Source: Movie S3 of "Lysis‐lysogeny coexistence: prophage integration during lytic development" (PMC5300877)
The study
The authors label phage DNA and the host attB site (where lambda DNA can integrate) in live E. coli, and follow both by time-lapse microscopy to study the choice between lysis and lysogeny.

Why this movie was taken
It follows a cell of host strain LZ731 (dam−, SeqA-YFP) infected by one phage, with other cells in view. The phage is the integrase-competent, fluorescently labelled λWT-FP. Frames overlay phase contrast with three channels. Yellow: SeqA-YFP on methylated phage DNA; only the original methylated strands are labelled, so each infecting DNA gives at most two foci after replication. Red: TetR-mCherry on a tetO array about 1,500 bp from attB. Cyan: gpD-mTurquoise2, a phage capsid protein, reporting lytic gene expression. Cells are on an M9 maltose agarose pad at 30 °C, imaged every 5 min in one focal plane; the printed clock runs from 2 to 152 min. Scale bar 1 µm.

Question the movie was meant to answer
How do the positions of the phage DNA and host attB relate over time, and what becomes of the infected cell?

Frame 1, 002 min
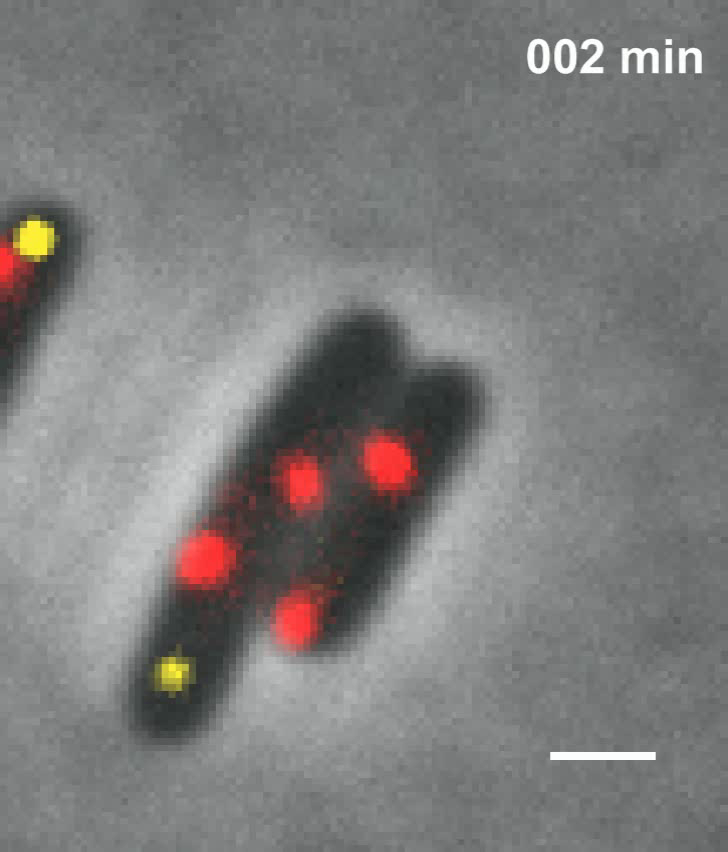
Phage lambda ejects its DNA into *E. coli*, where the linear genome circularises and the infection commits to one of two fates. In lysis, the phage replicates, makes capsids and bursts the cell; in lysogeny, repressor silences the lytic genes and integrase, with host IHF, recombines phage attP with attB. Integration requires the two sites to meet, so the experiment asks how phage DNA moves relative to attB and what fate follows. This dam− host cannot methylate its own DNA, so SeqA-YFP gathers on the methylated DNA the phage brings in.

Phage DNA is already inside the longer cell of the central pair: host-made SeqA-YFP forms one focus near a pole, which means the DNA has entered the cytoplasm. Its entry point was probably close by, as lambda is known to favour poles. A single focus suggests the original strands have not yet separated by replication. The cell carries two TetR-mCherry foci, so its attB region has been copied and segregated; the nearer copy lies roughly 1 µm from the phage DNA. The neighbour also has two attB foci but no clear phage focus. A third cell, partly in view, holds a brighter phage focus close to an attB signal. No gpD-mTurquoise2 is evident, so late lytic expression is not yet detectable.

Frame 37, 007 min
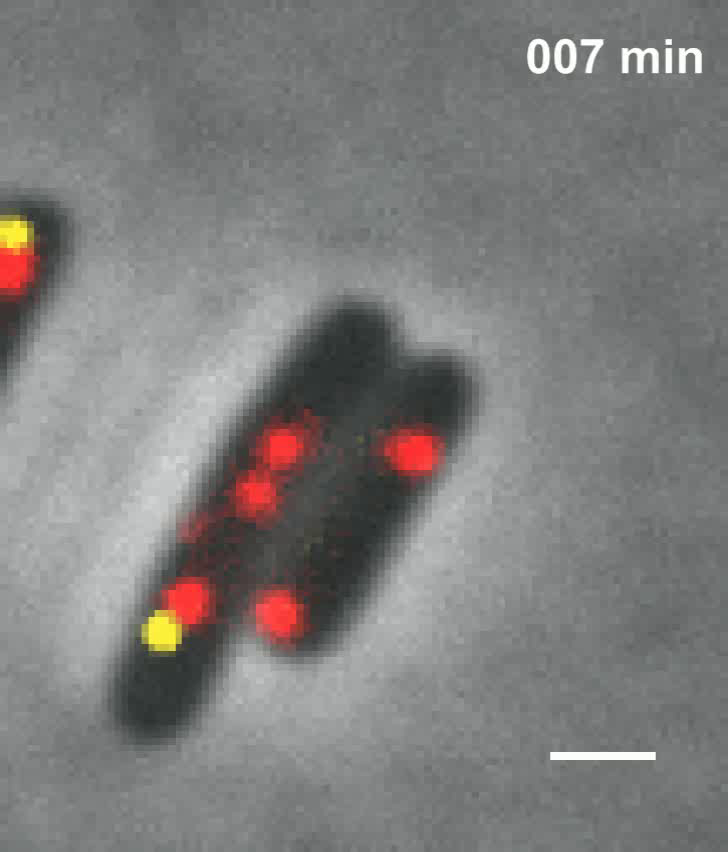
The phage DNA and one attB region have come much closer within five minutes, their foci going from about 1.1 to 0.4 µm apart. Both contributed: measured from the nearby pole, the SeqA-YFP focus moved inward while a TetR-mCherry focus moved outward. Chromosome segregation and local DNA motion may therefore bring attB toward the phage, rather than the phage doing all the searching. Proximity in one focal plane is not integration, and the foci still sit side by side.

The infected cell now shows three attB foci, two of them about 0.5 µm apart near midcell, so another copy has probably replicated and separated. Which earlier focus divided is unclear, since the brighter one could have held two unresolved copies. The phage focus is brighter, perhaps because more SeqA-YFP has bound, including to hemimethylated DNA if replication has begun, or because it moved into focus. No gpD-mTurquoise2 is visible, so the fate remains open.

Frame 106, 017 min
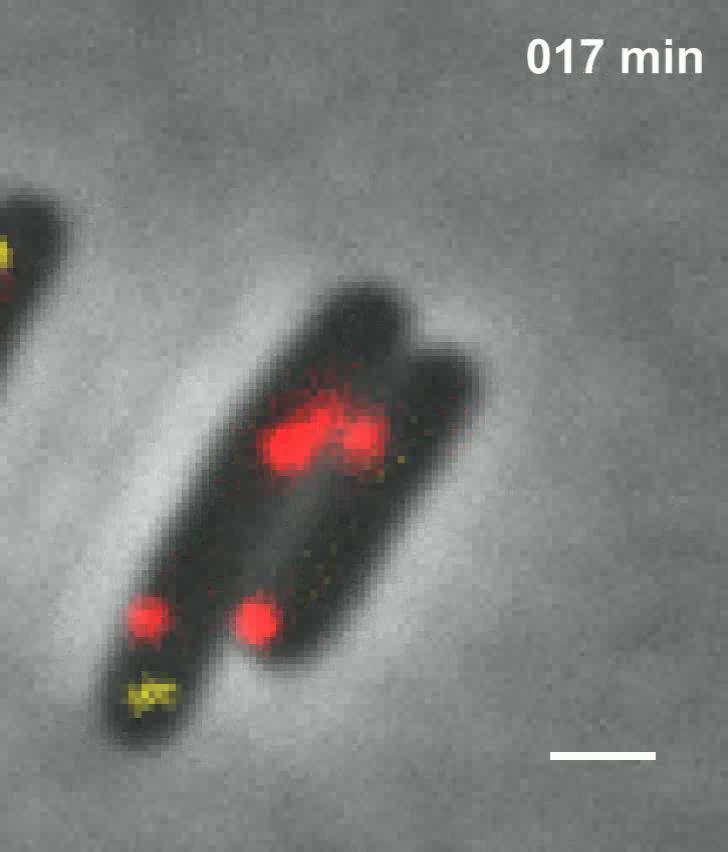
The phage DNA has left the attB region it approached, so the close encounter was brief and gives no sign of stable joining. By 12 min the SeqA-YFP focus had moved back toward the pole, widening the separation from about 0.4 to 0.8 µm; it remains polar at 17 min, about 0.7 µm from attB. The nearby TetR-mCherry focus barely moved during the separation, so the phage DNA did most of the travelling. Confined random motion is a likely cause, perhaps with the nucleoid limiting access from the pole.

SeqA-YFP on the phage DNA is now dimmer and broader. The two methylated strands may be starting to part after replication, but SeqA loss or movement out of the focal plane would look similar, and two foci are not resolved. Host DNA stays mobile. At 12 min a faint fourth TetR-mCherry focus showed toward the far pole, about 0.8 µm beyond the midcell pair, so a further attB copy may lie mostly out of the focal plane. The midcell attB signals now merge, beside a focus at the cell boundary that probably belongs to the neighbour. With the cell slightly longer and no gpD-mTurquoise2 evident, its fate remains open.

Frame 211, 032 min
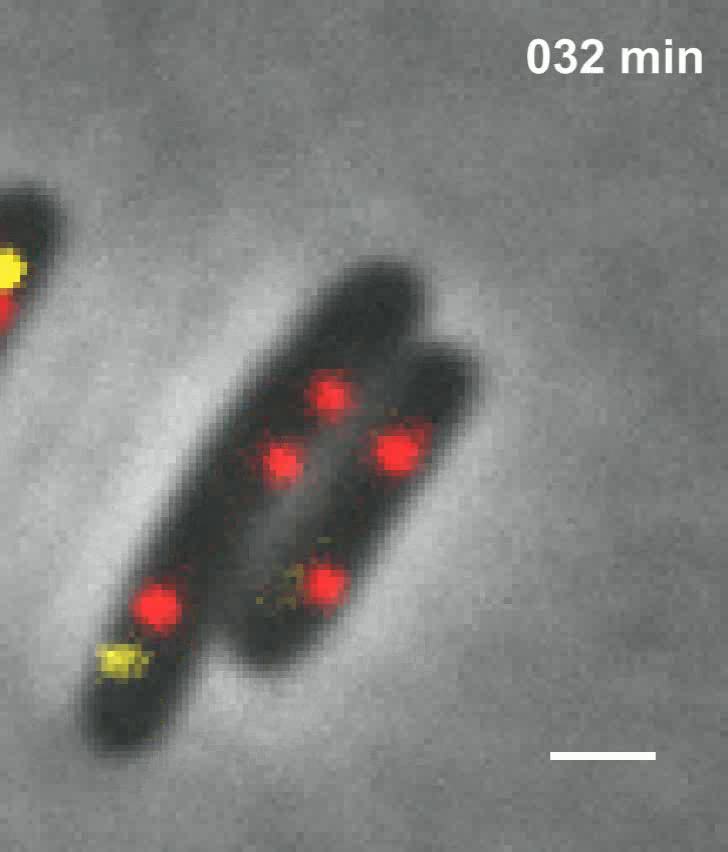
The phage DNA and nearby attB keep making brief approaches without settling together. At 22 min they swapped order along the cell: the TetR-mCherry focus moved about 0.7 µm to the polar side while SeqA-YFP moved inward, leaving them about 0.4 µm apart. By 27 min both had moved back and were nearly 0.8 µm apart; they are now about 0.6 µm apart. Both DNAs therefore move substantially, probably by confined random motion. Because attB itself reached the polar side, my earlier idea of the nucleoid keeping phage DNA from attB looks weaker.

SeqA-YFP became compact and bright at 27 min, then dim again, so the earlier dimming more likely reflects movement through the focal plane than strand separation. Only one phage focus is resolved, so replication remains unproven.

Host segregation continues: the merged midcell attB signals have parted to about 0.8 µm as the infected cell elongates. gpD-mTurquoise2 is still not evident, so its fate stays open.

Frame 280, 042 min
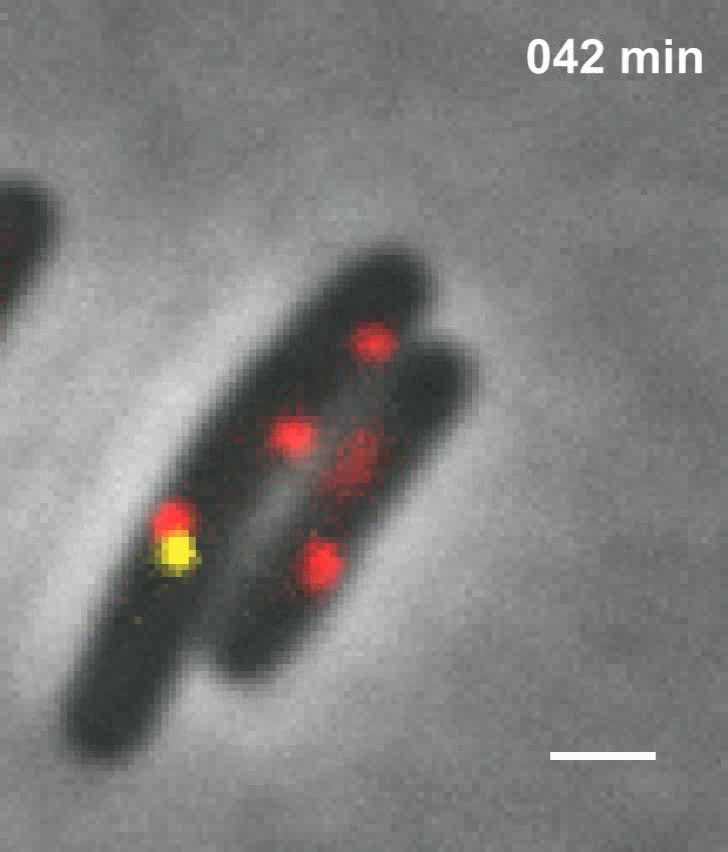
The phage DNA has probably replicated: at 37 min SeqA-YFP resolves into a bright and a dim focus about 0.3 µm apart. That is what parting of the two original methylated strands into daughter molecules should give, so the case for replication, which I called unproven, is now stronger. By 42 min only one compact, bright focus remains; the pair may have overlapped again, or the dimmer one may have left the focal plane.

The phage DNA and its nearest attB have also moved inward together. Relative to the pole, both advanced about 1 µm in ten minutes, far more than the cell's elongation explains, and they now touch at about 0.3 µm, the closest yet. Shared travel could mean the phage is being carried with the host chromosome, or the first sign of joining, but earlier approaches broke up within five minutes, so persistence is the test.

The other two attB copies have separated to about 1.2 µm as segregation continues. gpD-mTurquoise2 is still not evident.

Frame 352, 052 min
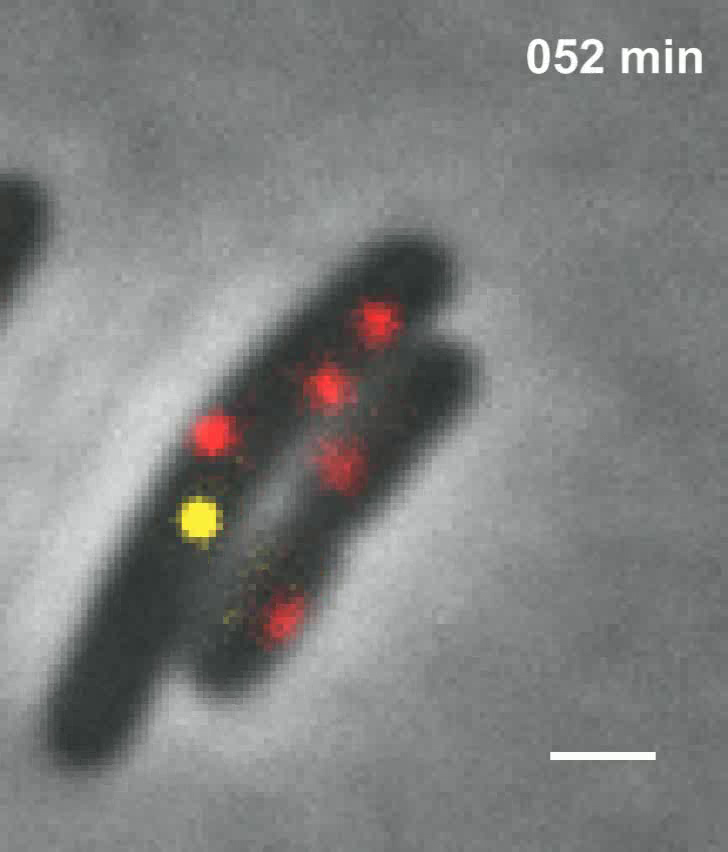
The phage DNA and attB have parted again, so the close contact did not become stable joining. It outlasted earlier encounters, with the foci still less than 0.5 µm apart at 47 min, but by 52 min they are about 0.8 µm apart. Integration would normally keep the two foci closer together. Both kept moving away from the phage's starting pole, but since 42 min attB has advanced about 1.0 µm and the phage DNA only about 0.5 µm. Host DNA motion therefore broke this pairing, and carriage of the phage with this attB region looks less likely. The phage DNA now lies near midcell, with all three attB copies toward the far half.

The second SeqA-YFP focus has not returned, so replication remains probable but unconfirmed; the bright single focus could hold both strands. The other two attB copies have drawn back to about 0.8 µm, showing that segregation is not a steady parting. The cell keeps elongating without evident gpD-mTurquoise2, while the uninfected-looking neighbour separates its attB copies from about 1.0 to 1.6 µm.

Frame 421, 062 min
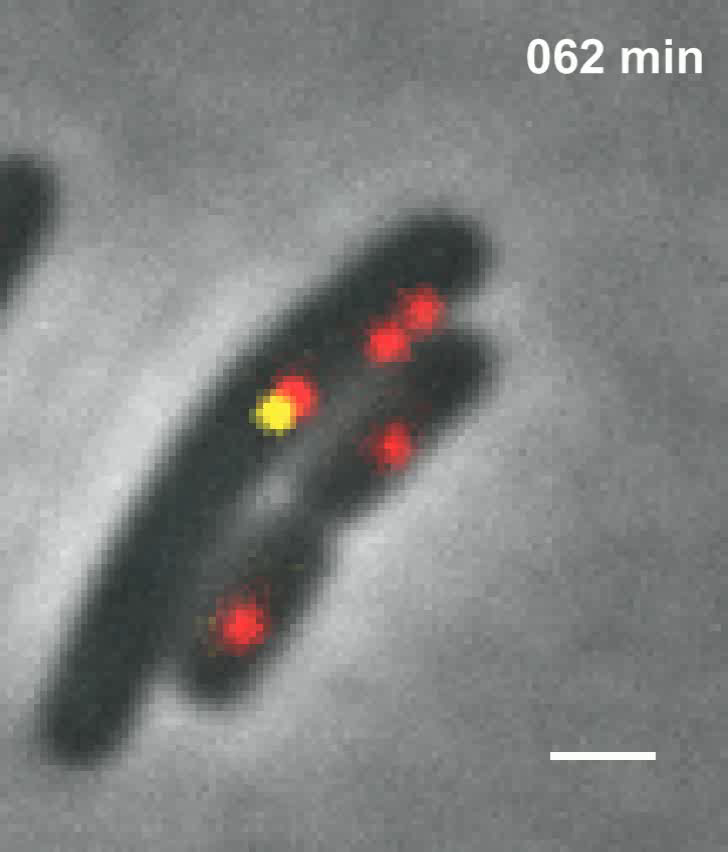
The phage DNA has caught up with attB again, as closely as at 42 min. The foci close from about 0.8 to 0.7 µm by 57 min, then to about 0.3 µm and partly overlap at 62 min. The phage DNA does most of this, moving about 1.2 µm farther from its starting pole while this attB moves about 0.7 µm the same way. Renewed pairing by random motion explains it, but integration would look the same at first, so the test is again whether it lasts.

The infected cell's other attB copies draw together to about 0.5 µm toward the far pole, leaving all three in that half of the cell. The neighbour, by contrast, now narrows at midcell with attB copies 2.2 µm apart, as expected before division; the longer infected cell shows no constriction. Its cytoplasm may carry a trace of gpD-mTurquoise2, too faint to establish late lytic expression.

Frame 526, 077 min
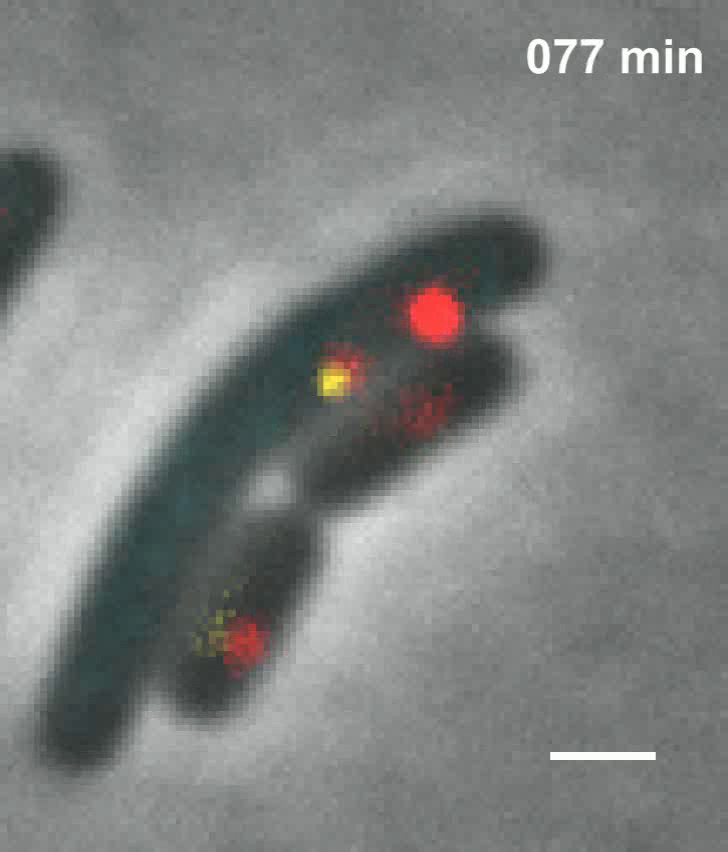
The infected cell has begun making phage capsid protein: gpD-mTurquoise2 builds up through its cytoplasm from 67 min and is clear by 77 min, while the neighbour stays dark. The faint trace at 62 min was therefore probably real. Late genes depend on antiterminator Q, so the lytic programme has probably reached its late phase. A weaker rise also begins in the partly visible third cell, which carried a phage focus at the start.

Meanwhile the phage–attB pairing has lasted longer than any before: the gap opens to nearly 0.5 µm at 67 min, then narrows to about 0.2 µm. Both foci move together away from the phage's starting pole, largely as the cell elongates. This could be integration or continued loose association. Lytic expression does not rule out integration, since different phage copies could take different courses.

The other two attB copies merged by 67 min into one intense TetR-mCherry focus, so their segregation has stalled or reversed. The infected cell lengthens without constricting, whereas its neighbour has almost divided, with one attB focus in each half.

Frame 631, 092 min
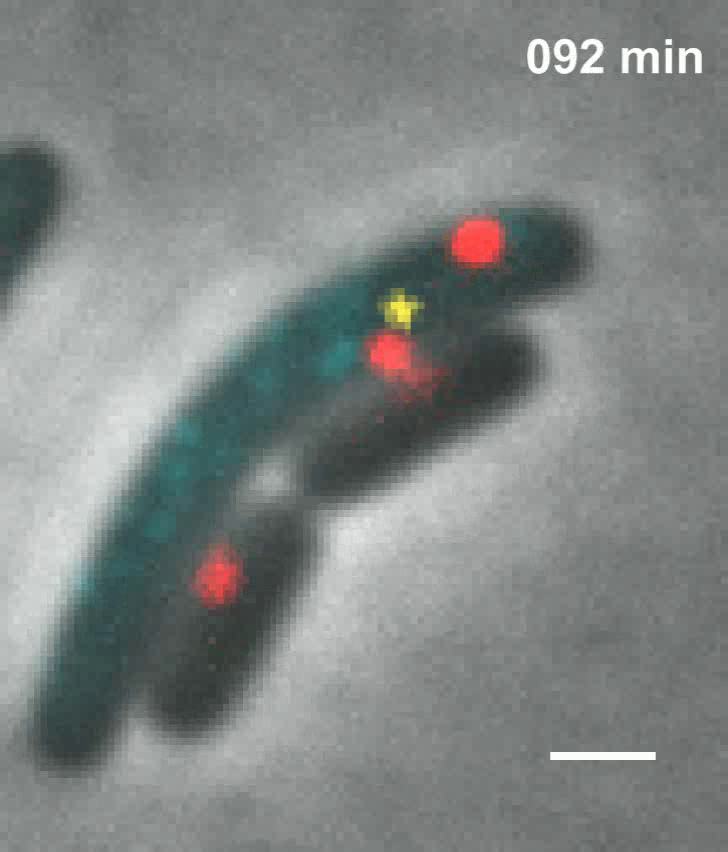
The infected cell is now strongly committed to making phage structural protein: gpD-mTurquoise2 keeps rising through its cytoplasm and is uneven by 87–92 min, with brighter patches mainly from midcell toward the phage's starting pole. The patches could mark capsid assembly, or protein crowding where the nucleoid is thinner; gpD alone cannot show that complete particles have formed. The cell still elongates without constricting or lysing, and the neighbour's two halves make no detectable gpD.

The phage DNA and attB stay about 0.2–0.3 µm apart through 87 min, then open to roughly 0.45 µm by 92 min as SeqA-YFP crosses to the far-pole side of attB. That loosening does not argue against integration: in the study's lysogeny movie, where the phage is taken to have integrated, the gaps mostly range from 0.2 to 0.6 µm. Both are tagged as extended DNA, and the tetO array lies beside attB rather than on it. Thirty minutes of continuous pairing strengthens the case for a lasting link, without proving recombination.

The far-pole attB copies remain unresolved as one intense focus. It lies about 1.4 µm from the phage-associated copy, as it did at 67–72 min, after a brief dip to 0.9 µm, so it shows no net separation. A faint TetR-mCherry signal beside the pair probably belongs to the neighbour.

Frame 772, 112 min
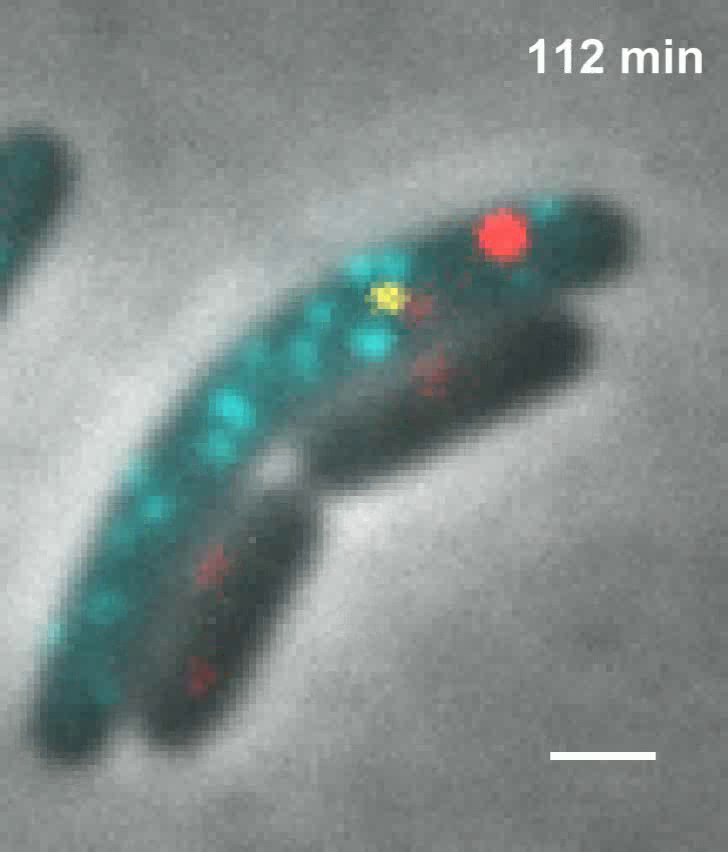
The infected cell has moved from making capsid protein to gathering it: gpD-mTurquoise2 sharpens from faint patches at 92 min into many discrete foci by 112 min. In other work, gpD is at first diffuse and then forms capsid foci at clusters of replicated phage DNA (PMC7393140), so these are probably maturing capsids or clusters of them, although gpD aggregates would look similar. Unlabelled progeny DNA, invisible to SeqA-YFP, would supply the genomes. gpD keeps rising in the partly visible third cell too, while the neighbour's daughters form no gpD foci.

The phage DNA and attB remain paired through a second cycle of loosening and tightening. They part to about 0.5 µm at 102 min, close to about 0.25 µm at 107 min, and are 0.3 µm apart at 112 min. This is the scatter expected of two tagged DNAs that share a chromosome, so it fits integration, but prolonged confinement beside attB would also fit. That TetR-mCherry focus dims sharply at 97 min, perhaps by leaving focus or losing TetR, while the far-pole focus stays intense.

The infected cell still elongates without lysing. In one neighbouring daughter, attB separates into two dimmer foci, now about 1 µm apart, as expected from copying and segregation in an uninfected cell. The faint signal by the pair now clearly lies in the other daughter.

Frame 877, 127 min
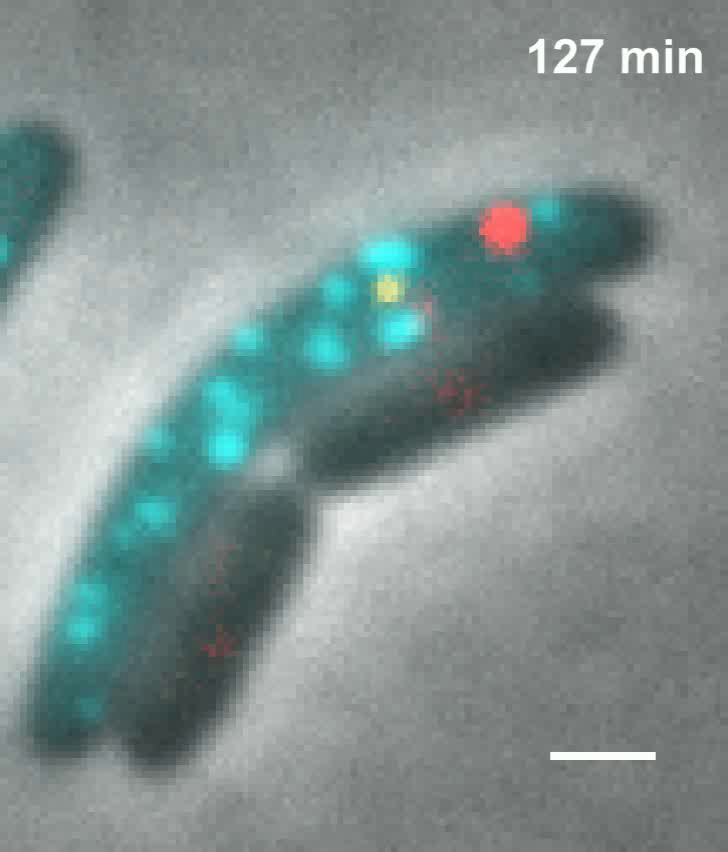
The infected cell is now gathering gpD-mTurquoise2 at established sites. The foci seen at 112 min keep roughly their places and brighten steadily through 127 min, while the surrounding cytoplasm brightens less. That fits continued late synthesis with capsids accumulating in clusters, although growing gpD aggregates remain possible. Many foci line the cell's edges, with few toward the far pole where the intense attB focus sits. In other work, lambda's DNA clusters, where capsids form, stay apart from the nucleoid and push it aside (PMC7393140), which could produce this arrangement.

The phage DNA and attB are still paired: their gap narrows from 0.3 to about 0.25 µm by 122 min, then reopens to about 0.4 µm, so they have stayed within 0.5 µm for 65 minutes. That is compatible with integration in a lytic cell but does not show recombination. SeqA-YFP appears smaller and dimmer and this attB signal nearly disappears, partly because strong gpD signal overlies them. TetR-mCherry also fades in the uninfected daughters, so infection alone need not explain its loss. The far-pole focus stays intense, which argues against general bleaching and favours movement out of the focal plane.

The infected cell lengthens slightly and remains intact, so lysis has not begun. The third cell now shows a clearer gpD focus, supporting its own lytic course.

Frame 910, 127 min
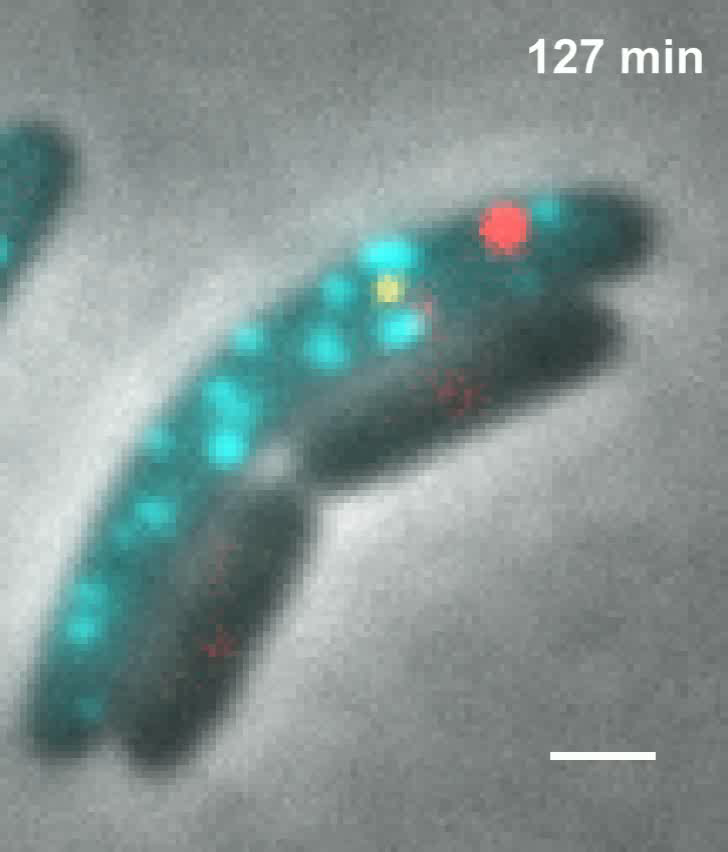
The system has not moved on: this frame repeats the 127 min time point, with the same clock and the same arrangement of foci. It therefore says nothing new about whether the infected cell has paused, or whether the phage DNA and attB are staying together.

The state at 127 min still stands. The infected cell is intact and full of gpD-mTurquoise2 foci, the SeqA-YFP focus lies about 0.4 µm from the fading attB signal, and the neighbour's daughters show no gpD. The open tests are whether the envelope fails, which would confirm lysis, and whether the phage DNA stays near this attB as its TetR-mCherry signal disappears.

